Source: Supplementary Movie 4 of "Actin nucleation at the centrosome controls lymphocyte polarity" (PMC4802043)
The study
The authors use a mouse IgG+ B-lymphoma line (IIA1.6) to ask how actin and the centrosome behave when the B-cell antigen receptor (BCR) is engaged by ligand-coated 3 µm latex beads. The contact zone between cell and ligand-coated bead is their model of the immune synapse.

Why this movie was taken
To follow F-actin in live cells given one of two bead types. Top row: BCR-ligand- beads (anti-IgM, which do not engage the BCR of these cells). Bottom row: BCR-ligand+ beads (anti-IgG, which do). Left column: transmitted light; right column: fluorescence, with Utrophin-RFP (red, F-actin) and eGFP-Centrin1 (green, centrosome). Spinning disk confocal, z-steps of 1 µm; the focal plane of the synapse is shown, so the centrosome may be out of plane. A companion movie shows the same cells at the centrosome plane. One frame every 5 min, from -5 to 30 min; stimulation is at 0 min. Scale bar 3 µm.

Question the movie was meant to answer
Does the F-actin signal in this plane, including at the cell-bead contact, change over time after bead stimulation, and does this depend on the bead type?

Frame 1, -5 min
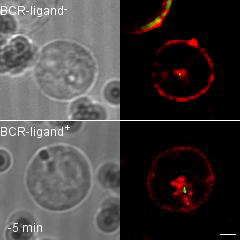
These are B-lymphoma cells carrying an IgG receptor, and they keep F-actin in two main places. A cortical meshwork under the plasma membrane supports cell shape and restrains receptor movement, and a second pool surrounds the centrosome, the main microtubule-organising centre. In B cells generally, BCR engagement triggers actin remodelling at the contact and can bring the centrosome toward it, supporting local antigen extraction. The experiment asks whether F-actin at the contact changes when a bead engages the BCR (anti-IgG), compared with a bead that touches the cell without engaging it (anti-IgM).

Five minutes before the stimulation time point, both cells look resting: they are round, with no spreading or cupping around a bead. Utrophin-RFP outlines the cortex and also marks F-actin beside the Centrin1 spot. This pool is compact in the ligand-negative cell but a larger, irregular cloud in the ligand-positive cell, whose cortex is dimmer. The ligand-negative cortex has a thickened patch and a weak stretch facing the neighbouring bead cluster, so uneven cortical actin exists before stimulation. Beads already lie near both cells, but no actin-rich synapse is evident. These starting differences probably reflect cell-to-cell variation, reporter level or focal plane, so each cell is best compared with itself.

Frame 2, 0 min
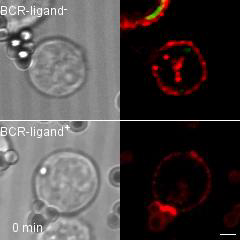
The BCR-ligand⁺ cell has assembled a dense F-actin plate where it meets newly docked beads, the first sign of an immune synapse. Utrophin-RFP forms a short, intense band at this contact, while the rest of the cortex stays thin and dim apart from a small patch on the far side. The beads glow faintly even away from the cell, but far less than the band. In B cells generally, receptor-driven Rac and Cdc42 activate WASP-family proteins and so Arp2/3-dependent branching (PMC6591008); that probably builds this plate, within the 5 min between frames.

The BCR-ligand⁻ cell also touches a bead cluster, yet it has no comparable plate there, only cortex weaker than on its other sides and isolated actin puncta nearby. Contact alone has not been enough.

Internal F-actin is faint in this plane of the ligand⁺ cell, and no Centrin1 spot is in view. This is not loss: the companion plane of the same cell still shows a large, bright pool beside Centrin1, about as big as at -5 min. The plate has therefore formed while the centrosomal pool is intact, more than two bead diameters from the contact. The ligand⁻ cell's internal F-actin is bright and fragmented.

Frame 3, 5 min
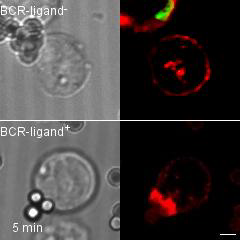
The BCR-ligand⁺ cell is enlarging its synaptic actin from a thin plate into a thick, two-lobed mass. The lobes overlie the two beads that touch the cell, while the third, outer bead stays dim, so strong assembly is restricted to direct contact. Continued BCR signalling is probably sustaining Arp2/3-driven branching and pushing membrane around the beads like a shallow phagocytic cup, although actin lying above or below the beads could look similar.

Meanwhile, its remaining cortex has dimmed. Only faint internal puncta are in this plane, mostly toward the synapse, but the companion plane shows that the pool beside Centrin1 persists at roughly a third of its 0 min signal, still far from the beads. Centrosomal F-actin is probably now falling as contact actin grows, as if nucleators or monomers were shared; bleaching and focus could add to the drop.

The BCR-ligand⁻ cell still builds no plate: its bead-facing cortex is now weaker, with stronger cortex on the opposite side. Its internal F-actin has rearranged yet remains bright. A faint Centrin1 speck lies in it, where the companion plane shows a clear spot, so this pool is centrosomal.

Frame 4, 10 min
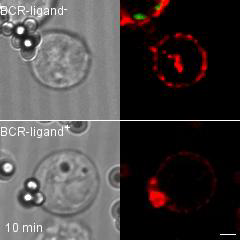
The BCR-ligand⁺ cell is concentrating its synaptic F-actin, in this plane, at the bead lying deepest against it. One lobe is now a compact, rounded mass over that bead and part of its neighbour, while the lobe at the upper bead has shrunk. Branched actin may be wrapping the best-engaged bead as a cup, but the preference depends on depth: in the companion plane the upper bead carries the brighter actin. The bead group has also shifted along the cell margin, so part of the change comes from bead movement or focus.

A short actin streak runs from the mass into the neighbouring cortex, which otherwise remains thin. The internal puncta are gone here, and in the companion plane only small remnants surround Centrin1, about one seventh of the 0 min signal, so centrosomal F-actin really is depleted rather than merely out of view. Centrin1 there lies about one bead diameter from the inner bead, having been more than two away at 5 min. The centrosome has approached the synapse as its actin thinned. In B cells generally, loss of centrosomal actin favours this movement (PMC6401660).

The BCR-ligand⁻ cell has patchy cortex around its whole edge, including a small punctum near the beads, so its earlier bead-side weakness was not lasting. It still has no synaptic plate, and its internal F-actin remains bright, now as one elongated body.

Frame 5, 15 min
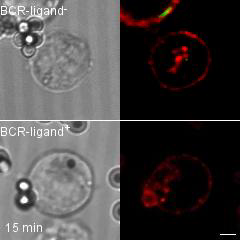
The BCR-ligand⁺ cell now shows a thinner, ring-shaped section of synaptic F-actin in place of the dense mass. Utrophin-RFP dims sharply in this plane, and the rim around a darker centre is about one bead wide, as expected for a cup cut in cross-section. The upper bead has little actin here, yet in the companion plane it carries the brightest contact actin, brighter than at 10 min. The dimming therefore does not show net disassembly of the synapse; actin is probably arranged differently at different depths around the bead group, whose third member is still wedged between the other two and the cell.

Puncta and a faint mesh now fill the cytoplasm behind the ring, while a large actin-poor region, probably the nucleus, lies away from it. No Centrin1 spot is in this plane, but the companion plane places it here, within a bead diameter of the contact. The centrosome has reached the synaptic side, so the mesh may be actin around it, actin on gathered vesicles or released synaptic filaments.

The BCR-ligand⁻ cell still forms no synaptic plate. Its internal F-actin stays bright, and a tiny Centrin1 spot beside it fits a centrosomal pool.

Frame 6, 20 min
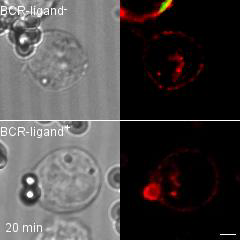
The BCR-ligand⁺ cell shows a strong F-actin cup again in this plane. Utrophin-RFP has brightened into a compact, closed ring with a slightly dimmer centre, around the lower bead and next to the inner one. The recovery argues against bleaching as the cause of the 15 min dip, and is either renewed assembly or a change of focal plane. The upper bead has only faint actin here but a bright patch in the companion plane, so more than one bead remains engaged. Sustained BCR signalling probably keeps Arp2/3-driven assembly going as older filaments turn over. The cell body now tapers toward the beads, perhaps because the cup and cortex pull on the contact, yet the beads remain at its edge, not engulfed.

Behind the cup, the diffuse cytoplasmic mesh has reduced to a short row of clumps between the synapse and the probable nucleus. The companion plane puts Centrin1 beside this row, still within a bead diameter of the inner bead, so the clumps probably surround the polarised centrosome, although vesicle-associated actin is also possible.

The BCR-ligand⁻ cell still builds no plate: its bead-facing cortex is weak, and its internal F-actin persists as a curved, elongated body.

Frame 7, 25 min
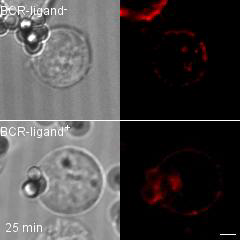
The BCR-ligand⁺ cell now shows a broader, dimmer F-actin network around the bead group instead of one compact ring. Utrophin-RFP outlines darker, bead-sized spaces, including at the upper bead, so several contacts are seen in one section. The cell has lost its taper, and its margin curves inward around the inner bead, suggesting partial cupping without visible engulfment. Continued BCR signalling probably supports actin turnover, but the beads have shifted and the focal plane has changed, so the network is at least partly a different slice of the same multi-bead cup.

Behind the synapse, the row of clumps has become one compact, bright F-actin body. No Centrin1 spot shows here, but the companion plane places Centrin1 against the synaptic side of this body, about half a bead diameter from the inner bead. It is therefore probably actin around the polarised centrosome, perhaps with gathered vesicles.

The BCR-ligand⁻ cell still forms no plate. Its long internal body is reduced to two dim clusters and its cortex is patchier. Focus has changed here too, and the companion plane still shows a compact pool around Centrin1, though dimmer than at 20 min, so this is not clear evidence of actin loss.

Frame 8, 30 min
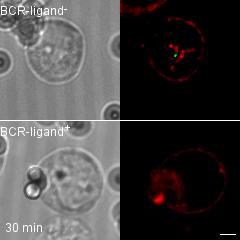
The BCR-ligand⁺ cell still holds F-actin on its synaptic side, but now as a diffuse mesh with one dense focus. Utrophin-RFP fills the cytoplasm between the beads and the probable nucleus, whose edge shows in transmitted light, and a bright spot sits beside the lower bead. The bead-outlining network and the compact internal body are no longer distinct. The focus is probably a site of continued Arp2/3-driven assembly. The companion movie, here at nearly the same plane, places Centrin1 inside the mesh, so the centrosome still lies beside the synapse; the mesh may combine centrosomal actin, filaments released from the cup and actin around vesicles. It resembles the 15 min mesh, so it may recur or reflect focus. The beads remain at the cell edge, not engulfed.

The BCR-ligand⁻ cell again shows bright, branched F-actin around a clear Centrin1 spot near its centre, so the dimming at 25 min was probably largely focal, and this pool is likely centrosomal. Its cortex is more continuous but still weak facing the beads. Over 30 min, only the ligand⁺ cell built strong, changing synaptic actin, though this is one cell per condition.

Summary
B cells keep F-actin in a cortical meshwork and around the centrosome. In B cells generally, BCR signalling through Rac/Cdc42 and Arp2/3 builds branched actin at the synapse. At -5 min both cells were round, with cortical actin and an internal pool beside Centrin1, and neither had a synaptic plate. At 0 min the BCR-ligand⁺ cell formed a dense actin band where beads had docked; its internal pool was faint here but intact in the companion centrosome plane. The band thickened into two lobes by 5 min and formed a compact mass at the inner bead by 10 min, when the centrosomal pool was nearly gone in both planes. This plane then showed a dimmer ring at 15 min, a bright closed ring at 20 min, a broader network at 25 min, and a diffuse mesh with one dense focus at 30 min. Actin also appeared between the beads and the probable nucleus from 15 min, where the companion plane places Centrin1. No bead was visibly engulfed. The BCR-ligand⁻ cell, beside a bead cluster, built no plate and kept internal actin that changed shape around Centrin1.

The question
Yes, in these two cells: synaptic-plane F-actin changes after stimulation, and the change depends on bead type. The BCR-ligand⁺ cell gains strong contact actin (0 min), which is largest at 5 min in this plane, then appears as a ring (15 and 20 min) and a mesh with a focus (30 min). The BCR-ligand⁻ cell's bead-facing cortex stays patchy, often weak, throughout. Centrosomal actin falls in the first cell between 0 and 10 min, as the companion plane confirms, but persists in the second.

The movie answers clearly that contact actin differs, but only partly how it evolves. There is one cell per condition, 5 min sampling, one plane at a time, different bead arrangements and unequal starting actin. The 15 min dip is not seen in the companion plane, and later dimming, shared by the cortex of both cells, may include bleaching.

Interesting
First, the BCR-ligand⁺ synapse differs with depth. From 15 to 20 min this plane shows one ring near the lower bead, while the companion plane shows the brightest actin at the upper bead. The cell is probably holding several contacts in one uneven cup rather than choosing one bead. Confidence is moderate; whole-volume imaging with labelled BCR and single-bead contacts would test it.

Second, the plate appears before centrosomal actin is lost: the centrosomal pool is intact at 0 min, about a third at 5 min and about a seventh at 10 min, while contact actin peaks. Nucleators may be shared; Arp2/3 recruitment from centrosome to synapse has been reported in other work (PMC7890359). Local disassembly is an alternative, since proteasome activity is needed for centrosomal actin clearance in B cells (PMC6401660). Confidence is moderate for the order, low for the cause. Whole-volume quantification and Arp2/3 tracking, with CK-666 or proteasome inhibition, would test it.

Third, actin clumps and mesh gather between the synapse and the probable nucleus (15 to 30 min), together with Centrin1, which in the companion plane moves from more than two bead diameters from the contact at 5 min to within one from 15 min. Centrosome polarisation has probably brought this actin along, as centrosomal or vesicle-associated filaments. Confidence is high for the centrosome's position, low for the identity of the actin. Lysosome, nuclear and microtubule markers would distinguish these.

